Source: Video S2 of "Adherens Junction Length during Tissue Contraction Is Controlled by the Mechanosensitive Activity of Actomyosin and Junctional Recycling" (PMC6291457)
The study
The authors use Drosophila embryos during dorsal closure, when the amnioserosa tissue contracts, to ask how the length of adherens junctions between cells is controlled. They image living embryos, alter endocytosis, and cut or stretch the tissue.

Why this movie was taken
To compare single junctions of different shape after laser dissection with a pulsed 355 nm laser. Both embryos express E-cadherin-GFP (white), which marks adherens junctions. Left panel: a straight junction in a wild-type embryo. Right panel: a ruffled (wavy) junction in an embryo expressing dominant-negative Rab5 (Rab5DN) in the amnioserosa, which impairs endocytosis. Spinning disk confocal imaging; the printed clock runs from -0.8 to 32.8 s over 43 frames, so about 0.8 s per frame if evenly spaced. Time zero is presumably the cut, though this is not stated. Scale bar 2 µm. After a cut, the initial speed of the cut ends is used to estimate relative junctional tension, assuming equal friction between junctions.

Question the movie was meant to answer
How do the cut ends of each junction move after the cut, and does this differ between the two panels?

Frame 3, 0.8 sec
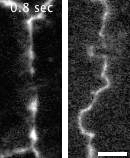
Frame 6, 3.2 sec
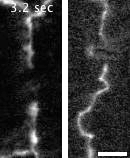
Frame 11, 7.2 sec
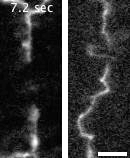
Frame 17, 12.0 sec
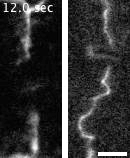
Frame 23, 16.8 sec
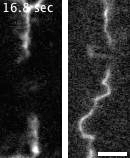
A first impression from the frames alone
The Rab5DN gap shifts along the junction while its width stays almost constant. The laser mark stays fixed and can serve as a reference. At 0.8 s most of the missing junction lies on one side of it: one visible end stops about 1 µm short of the mark, while the other end is within about 0.5 µm. By the last frames this is reversed. The first end reaches almost to the mark, and the other has retreated to about 1 µm from it together with its kink. The width stays near 1.5 µm only because two opposite changes cancel. End-to-end distance would therefore report almost no recoil, although one stump's kink moved about 0.7 µm. Inference: there was a real one-sided release, masked by the return of junction signal on the other side.

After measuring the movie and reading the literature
A steady laser gap hides real junction recoil
In one laser-cut wavy junction of a fly embryo, the dark gap keeps nearly the same width although features on the two cut pieces move apart by about 0.7-0.85 µm, because a stretch of junction that had turned faint and blurred beside the cut comes back into view.

What cannot be settled here comes first: this is one Rab5DN cut, seen in one focal plane. Whether other cuts behave this way, and why the signal returns, is untested.

A junction under tension should pull apart when cut. Here the ends seem hardly to part: from 0.8 s to 32.8 s the gap goes from 1.5-1.6 to 1.4-1.5 µm at the stricter thresholds; looser ones add an early widening of about 0.3 µm. The first reader saw that the gap nevertheless slides past the laser mark. That is correct. The mark appears with the cut and stays put. Against it, the upper visible tip approaches from 0.87 to 0.30 µm while the lower retreats from 0.63 to 1.12 µm.

The kinks show what the junction itself did. The lower moves 0.62 µm away from the cut, the upper 0.30 µm the other way before relaxing slightly. They separate with a time constant near 6 s, by 0.7-0.85 µm after the first post-cut frame, depending on the tracker. Drift cannot do this. The release is real, as the reader inferred, but two-sided, about 2:1.

The gap stays narrow because about 0.7 µm of junction above the cut, faint at first, returns. In the half nearer the kink, away from the mark, the line becomes about twice as broad and half as bright after the cut, then recovers, while its summed signal stays roughly level; a control stretch changes little. That favours blurring over bleaching. Several points go against it: early errors are large, frame 6 dips, the half nearer the cut is unresolved, and some haze was there before the cut. I put blurring at 0.65. In the one WT cut the gap simply opens.

The source paper reports slower retraction in ruffled junctions. It scores tips by manual tracking, but also vertices, with the same overall trend. Its Figure 1D seems to show another Rab5DN junction that parts normally. The masking is not mentioned in what I read, including the combined PDF passages. The nearest known paper, on folded histoblast junctions, attributes early apparent relaxation to lost cadherin signal; a protocol warns of bleaching without cutting. What is left as new is one case of the opposite sign: returning signal that hides recoil.

This is a measurement caveat for this movie, not evidence against the paper. The landmark speed per side, 0.067 µm/s, falls within the range plotted for Rab5DN vertices at low straightness.

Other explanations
1. Whole-junction drift. For: shared rightward shift of several pixels and about 0.1 µm down late. Against: kinks move in opposite directions, mark fixed. 0.04 as the whole account.
2. Bleaching, then recovery of E-cadherin-GFP. For: nearest stretch dimmest; near-cut areas unresolved; frame 6 dip. Against: area roughly level while the line sharpens in about 8 s. 0.2.
3. Regrowth or zippering of the upper end towards the cut. For: visible tip advances 0.57 µm. Against: length matches the old segment and most of it sharpens together. 0.1.
4. Purely one-sided release (first reader). Against: upper kink moves 0.2-0.3 µm away too. 0.05.
5. Mark or its rim taken for junction. Affects the early lower tip at low thresholds only; not the landmarks.

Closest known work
Nearest: PMC11175506 (opened at passages). Cuts in folded Drosophila histoblast junctions hardly relax; the small change at 0-2 s is put down to loss of cad:GFP signal when the hole forms. Same: folded junction, cadherin marker, signal change kept apart from recoil. Left as new: here signal comes back and cancels real recoil, in one cut.
PMC10366990 (opened at passages): warns that weak laser power only bleaches and that autofluorescence marks photodamage; uses image velocimetry. No such case in the passages read.
PMC6424563 (opened at passages): scores vertex separation; no tip comparison in the passages read.
PMC6291457 (source, opened): tracks tips and vertices.

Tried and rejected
Drift (mark fixed, landmarks opposed). Duplicated frames (frame differences steady at about 16). Frame 2 left out as the cut flash. A single tip threshold (four used; early width depends on it). Fixed-template matching hit its search limit and was redone with updated templates. Unconstrained ridge tracing jumped onto the mark's rim in frames 3-5 and was replaced by fits in mark-free rows, which settle the half nearer the kink only, and with wide errors early. One-sided release rejected. Searches found no report of this masking.

